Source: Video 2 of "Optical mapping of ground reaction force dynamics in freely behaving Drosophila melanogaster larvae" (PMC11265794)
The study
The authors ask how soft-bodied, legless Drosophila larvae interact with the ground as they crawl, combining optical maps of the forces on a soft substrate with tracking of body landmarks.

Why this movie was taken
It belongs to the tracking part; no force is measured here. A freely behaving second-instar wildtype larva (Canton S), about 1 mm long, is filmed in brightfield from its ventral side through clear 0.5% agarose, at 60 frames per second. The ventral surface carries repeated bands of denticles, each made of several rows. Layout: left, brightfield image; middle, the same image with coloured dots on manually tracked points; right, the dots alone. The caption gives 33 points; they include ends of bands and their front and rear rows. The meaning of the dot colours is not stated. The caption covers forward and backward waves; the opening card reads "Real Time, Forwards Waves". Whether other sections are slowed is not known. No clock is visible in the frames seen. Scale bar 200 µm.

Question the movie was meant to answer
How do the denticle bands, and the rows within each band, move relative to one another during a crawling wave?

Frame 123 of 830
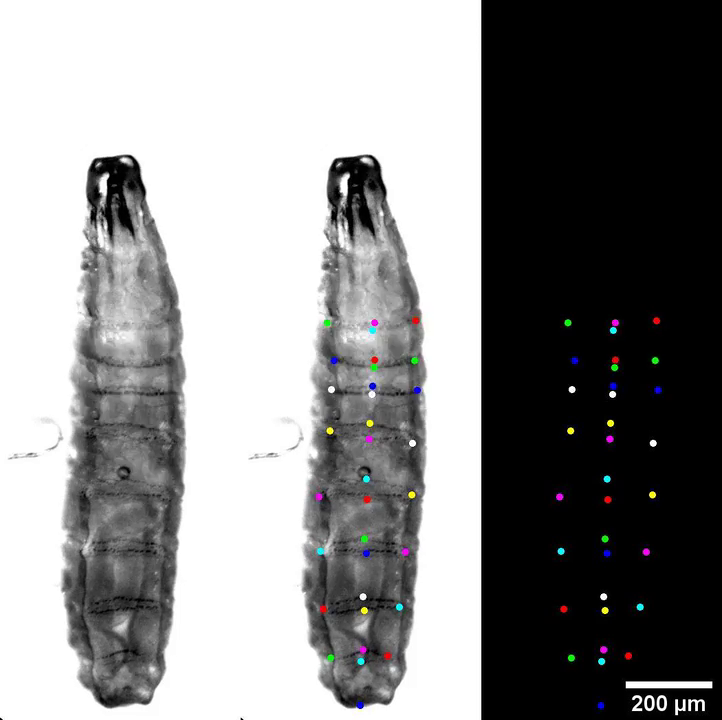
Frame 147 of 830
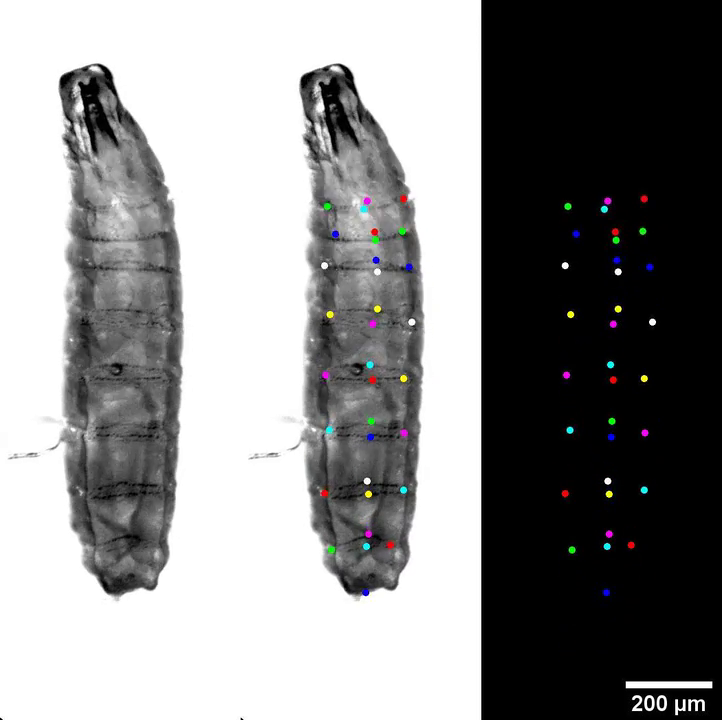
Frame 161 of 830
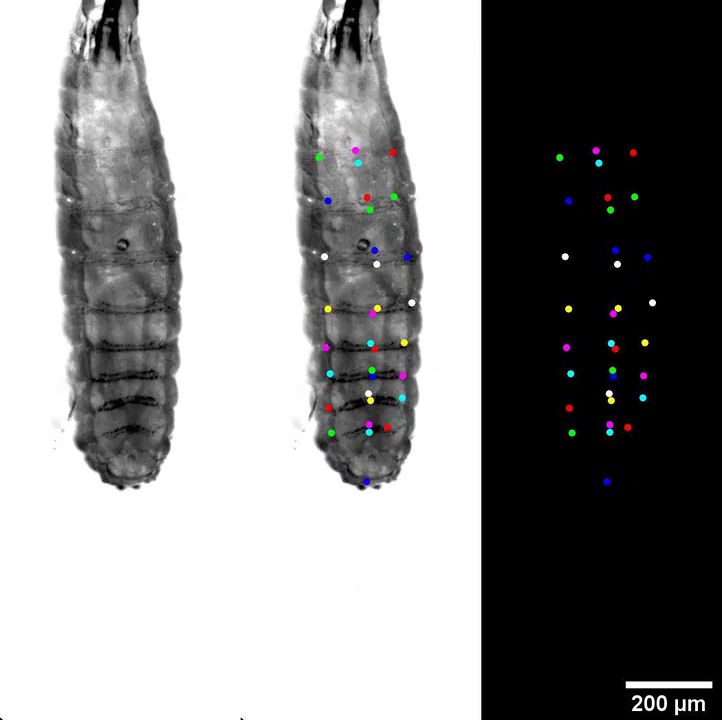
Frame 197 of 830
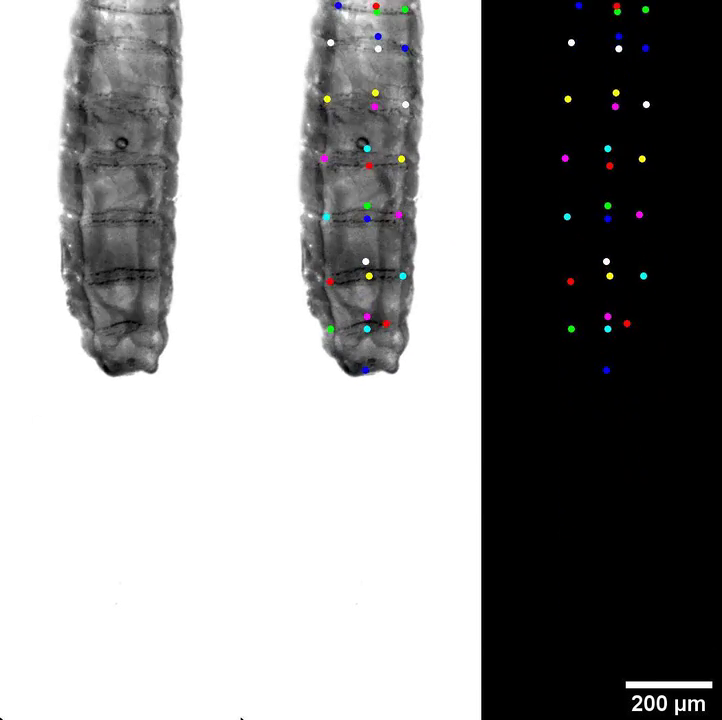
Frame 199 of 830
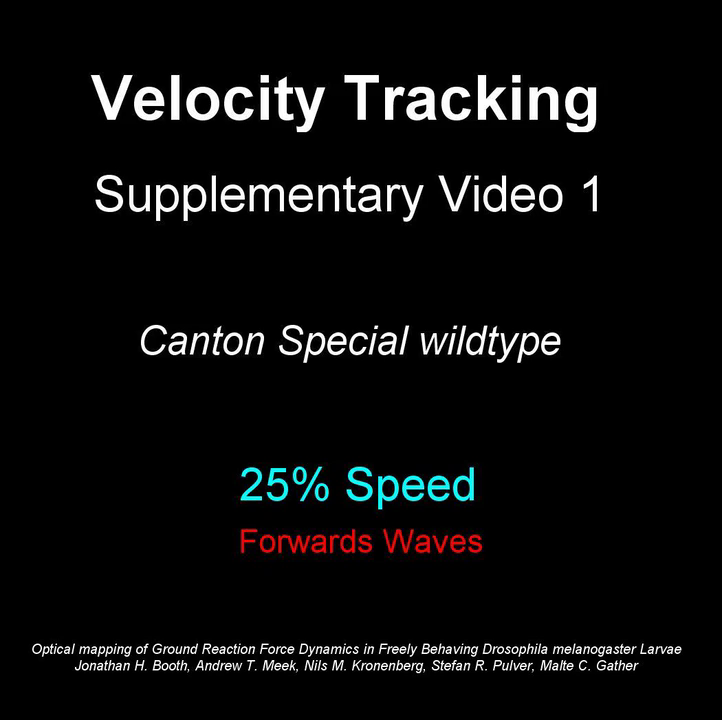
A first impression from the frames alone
One stride is about two segments long, so bands replant close to where the band two segments ahead in the direction of travel had stood. Seen in frames: reading left-end points off the sheets (about 4.5 µm per pixel, error about 10 µm), bands eight, seven and six at frame 150 sit within about 10 µm of where bands six, five and four stood at 128. At 172, bands eight to five again lie within about 15 µm of the bands two ahead at 150. In the backward stride, bands one and two at 807 lie within about 10 µm of where bands three and four stood at 711, and later-planting bands drift to about 40 µm. The last forward stride is shorter (about 235 µm) and misses by roughly 10 to 45 µm. Inference: this may simply follow from a fixed total shortening. Alternatively, denticle imprints in soft agarose may favour reuse of earlier contact sites. The notes give stride length but not this match.

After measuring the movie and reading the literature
Larval footprints overlap only because stride nears two segments
In three forward strides of one fly larva each belly band moved about two segments (1.9 to 2.1) and so landed near ground used earlier by the band two ahead; this most likely just follows from stride size, since the match worsens when the stride changes and one confined larva missed by almost half a segment.

What could not be tested comes first: no imprint is visible because the ground is saturated, there is no imprint-free agarose control, and Video 2 offers only three forward strides of one larva and one backward stride, too few for a shuffled-stride test.

A crawling larva lifts its belly bands in turn, carries them forward and plants them. The first reader saw bands landing where the band two segments ahead had stood. Tracking all 33 dots confirms this for forward waves 1 and 2: 37 of 48 point landings lie within 15 µm, with posterior-row ratios of stride to spacing of 2.00 and 2.07. In wave 3 the stride drops from 260 to 237 µm, only 5 of 18 are that close and 18 of 18 fall short. In the backward stride 5 of 23 are close, and the miss grows to 44-60 µm, a third of a segment. The first reader's single scale was wrong there.

Is the larva aiming? A band's stride follows its local spacing weakly (slope 0.18-0.28), a figure inflated by a shared coordinate. One fixed stride per wave gives nearly the same residuals (15.0 against 14.5 µm, posterior row), though the observed ones are slightly smaller in all four point sets, so weak adjustment is not excluded.

In other preparations, one Video 3 wave on an elastic cavity has ratio about 1.9, if the rear contact is correctly identified; Fig 6b looks similar by eye. These count for a stride near two and, because such a surface should hold no dent (inference), against imprints. In the pipette (Video 1), one wave nets 0.42 segment, nearly midway between old sites. The source's own plot shows animals travelling 11-23% of body length. With a segment near 10%, that is about 1.1-2.3 segments if plotted per wave (inference).

The best explanation is therefore geometry: stride equals the shortening held in the wave. Spacing falls to 35-45% of its planted value and about 3.5 bands move at once, giving about two spacings in this larva. The mechanism is inferred; only positions are seen. The nearest paper opened, PMC9199175, gives stride and segment lengths that I divide to 1.7 segments, and PMC4345013 shows stride varying with speed. What is left as new is a small geometric remark. Figures 2, 2-supp 1, 4-supp 1 and 6 were opened; the rest were not, as calls ran out. Verdict: match confirmed for two of three forward strides, imprint reading not supported, low interest.

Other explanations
1. Imprints in soft agarose attract or trap bands (about 3%). For: 37 of 48 close landings in waves 1-2; slight excess fit over a fixed stride. Against: wave 3 (5 of 18 close) and backward (5 of 23) miss without correction; ratio about 1.9 also on an elastic cavity, which should keep no lasting dent (inference). Untestable directly: vacated ground saturated at 255.
2. A preferred stride of two segments without imprints (about 7%). For: near-two ratios in 4 of 4 Video 2 strides, 1 Video 3 wave and 1 Fig 6b wave. Against: 11-23% spread between animals, one confined wave at 0.42, and a 9% stride fall between waves at unchanged spacing.
3. Artefact (about 2%). For: manual keyframing gives perfectly flat plateaus and can hide slip; debris uncertainty up to about 9 µm. Against: four point sets agree, and the effect (stride 237-260 µm) is far larger.

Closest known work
Nearest: PMC9199175 (opened, passages read). Third-instar stride 0.70 mm, maximum segment length 0.41, minimum 0.21 mm; my division gives 1.7 segments per stride. Same: stride and segment shortening. Different: older instar, dorsal view, and no footprint match in the passages read. PMC4345013 (opened): stride 0.89 ± 0.16 mm, varying with speed. PMC10409504 (opened): 268 strides; speed follows frequency more than stride length. PMC3616270 and PMC10075400 (opened): no relevant passage. Left as new: only the remark that a near-two stride puts bands near older footprints, in 3 forward strides of one larva; it follows from stride and spacing. Heckscher 2012 was not in the search results.

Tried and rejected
A first residual table misaligned T3, A1 and A2 by one wave and gave false misses near -240 µm; recomputed in a check. Imprints sought in vacated ground: saturated. Stick centroid at frames 761-785 ignored because the head enters the box. Other waves of Videos 1 and 3 not used, because the posterior end leaves view and band identity is ambiguous. A check and Fig 6b values were read by eye.

